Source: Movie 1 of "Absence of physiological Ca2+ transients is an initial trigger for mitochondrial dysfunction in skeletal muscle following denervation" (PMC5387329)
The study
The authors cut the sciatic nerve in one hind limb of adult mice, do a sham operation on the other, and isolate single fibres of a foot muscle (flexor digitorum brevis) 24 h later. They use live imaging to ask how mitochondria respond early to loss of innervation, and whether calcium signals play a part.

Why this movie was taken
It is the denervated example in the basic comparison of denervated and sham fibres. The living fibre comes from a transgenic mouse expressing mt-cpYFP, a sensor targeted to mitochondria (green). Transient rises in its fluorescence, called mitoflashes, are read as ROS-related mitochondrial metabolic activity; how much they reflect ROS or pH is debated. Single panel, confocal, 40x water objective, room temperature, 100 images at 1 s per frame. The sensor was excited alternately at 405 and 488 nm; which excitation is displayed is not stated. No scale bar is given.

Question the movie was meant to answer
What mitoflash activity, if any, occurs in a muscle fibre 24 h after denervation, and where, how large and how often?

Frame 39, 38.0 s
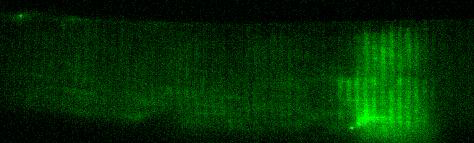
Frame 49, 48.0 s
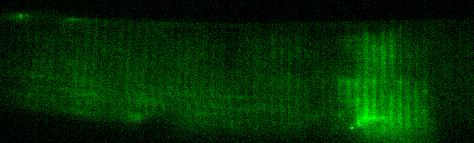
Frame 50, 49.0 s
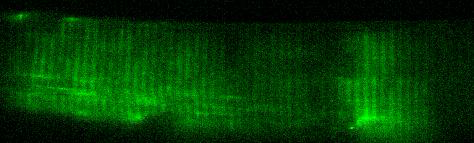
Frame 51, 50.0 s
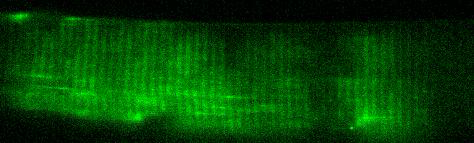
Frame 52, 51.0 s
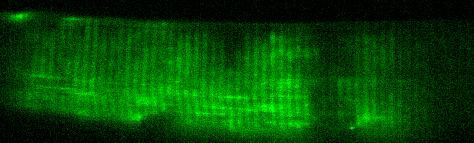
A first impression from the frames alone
Two separated mitochondrial territories fire alternately, with the fibre's large onsets about 7-11 s apart. Seen: large onsets fall near 37-38, 49, 56, 67, 77-78 and 88-89 s and strictly alternate between two territories separated by a segment that does not fire. Each territory repeats about every 18-22 s, and four of the five intervals between successive onsets are close to 11 s. At about 88-93 s the inner part of the first group also brightens by up to a fifth, just as the far end of the second group fires. Inference: the groups may be antiphase oscillators linked across the gap. Alternatively, one fibre-wide trigger about every 10 s could be answered every second time by each territory because its mitochondria need time to reset, as in period-2 alternans. Six events could alternate by chance. Periodic paired territories would be more than sporadic mitoflashes, and the background does not predict them.

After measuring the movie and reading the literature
Two muscle-fibre zones flash in turn, perhaps by coincidence
In one denervated mouse muscle fibre, two separate zones of mitochondria each flashed three times about 20 seconds apart and took turns, but two unconnected zones with similar rhythms would usually take turns anyway, so no link between them is shown.

The test that would decide this claim, a longer record or a perturbation of one territory, cannot be run on 100 frames. What follows rests on one fibre and six large events.

In this fibre two mitochondrial territories flash on either side of a dim segment. The right brightens at 37.3, 56.4 and about 78 s, the left end at 48.5, 66.8 and 88.1 s. The steps are local and far above noise, and not due to drift, saturation, repeated frames or a global change. The reader's alternation holds for 6 of 6 large events. It fails for 3 of 9 when weak right-side events at 8.8, 29.2 and 90.6 s are counted. It recurs in 0 of 4 other movies.

Alternation alone proves little. Sliding one observed train against the other gives it 91% of the time. Spacing this even is rarer, 6%, and rarer still if rhythms are loose, as in the two other repeating fibres. The right-to-left lag is nearly constant (11.1, 10.5, 10.3 s). These count against pure chance. Against coupling, right switch-off is not locked to left onset and the left's slow pre-flash rise starts before the right fires. Against a hidden 10 s beat, the left shows no step near 9, 19 or 29 s, in a test that finds its three flashes clearly. One other fibre repeats with a single territory; the only other fibre with two repeating zones, CsA-treated, has them nearly in phase.

Each flash ends as a moving front, and columns that had switched off more re-brightened more (the correlation is inflated by a shared term, and the 78 and 90.6 s events have exceptions). I first took this for a local clock. It is not: delays from switch-off to the next flash run from 5 to 17 s within near-synchronous onsets. Switch-off seems to permit re-flashing, and something territory-wide times it. Its cause is untested, and so is any role of ROS, pH, calcium or the pore. The gap's silence is not shown either; light fades into it from both sides.

The paper plots the right train: Fig. 4A matches this movie (r = 0.98). Figs 1-3 collapse time, and I found no mention of phase. Repeated firing by fixed clusters in skeletal fibres is known (PMC2946926). Only the relative timing and the graded re-flash remain.

I put independence at about 65%, coupling or a shared trigger at about 27% together, with no claim beyond this fibre.

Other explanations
(1) Coupling across the gap, antiphase or with a delay: about 15%. For: R-to-L lag 11.1, 10.5, 10.3 s (3 of 3); evenness 6%; slow pre-flash rise in L (x 40-140, up to +9 counts, almost absent at x 180-260, so not optical spread from R) during R's first flash. Against: that rise begins 1-2 s before R's onset; R switch-off half-time relative to L onset is +0.7, +2.9, +8.2 s, not locked; alternation in 0 of 4 other movies.
(2) Fibre-wide trigger about every 10 s answered every second time: about 12%. For: weak R events at 8.8, 29.2 and 90.6 s lie near the L phase (post hoc); near-synchronous onset over mitochondria with very different off times (5-17 s) requires a territory-wide trigger of some kind. Against: L step at 9-10 s is 0.1 counts or less, and at 18-21 s and 29-30 s L, M and R all fall rather than rise, except R's own weak 29 s rise; R fires 8 s after 29 s; R does not rise at L's 48.5 or 66.8 s onsets.
(3) Laser, frame-schedule or display artefact: about 5%. Local onsets and flat background argue against it; light sensitisation was not testable here (no dose change in this movie; negative in a related preparation, PMC2946926).
(4) Motion or focus: about 2%. Lateral drift under 1 px; focus was judged only from stable stripes.

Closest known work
Nearest opened: PMC2946926 (opened in passages; mouse skeletal fibres, ratiometric pericam). Flashes of about 20 s from discrete clusters; 'the same cluster could flash several times during a 3 min record', same shape; laser intensity had no effect. Same: fixed discrete units that repeat. Differs: small units (mostly under 5 um2), no denervation, no phase between units in the passages read. Left as new: the relative timing of two large territories in one fibre, and re-flash limited to the part that has switched off.
PMC5387329 (source, opened): same fibre, one-territory repetition plotted; pairing absent.
PMC2813265 (opened in passages; cardiac RIRR model and data): clusters oscillate, entrain neighbours, and without diffusion oscillate independently with one period; last to depolarise is first to repolarise. Differs: heart, membrane potential, 87 s model period, synchrony rather than alternation.
PMC4151091 (opened in passages): frequency clusters in heart cells, no antiphase in the passages read.
PMC7642813 (opened in passages; review sharing authors with the source): none.
PMC3981180, PMC7311550: abstracts only. PMC19119: not available, unchecked.

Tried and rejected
Fixed local reset time as the timer: rejected, delays 5-17 s within near-synchronous onsets. 'Only switched-off mitochondria re-flash' kept only as a graded dependence, with exceptions at 78 and 90.6 s. Strict alternation over the full record: broken by weak R events. Left onset switching R off: 0.7 s coincidence in cycle 1, not kept (2.9, 8.2 s). R onset starting the L rise: rise begins 1-2 s earlier. Hidden beat near 9, 19, 29 s in L: none, while the same step test scores 51, 28 and 11 counts for the three L flashes (L spread 0.49). Global steps, duplicates, saturation, drift: none. A silent gap: not demonstrable, smooth spread from both sides. Stripe period 8.5 px not used for scale because stripe identity is uncertain.

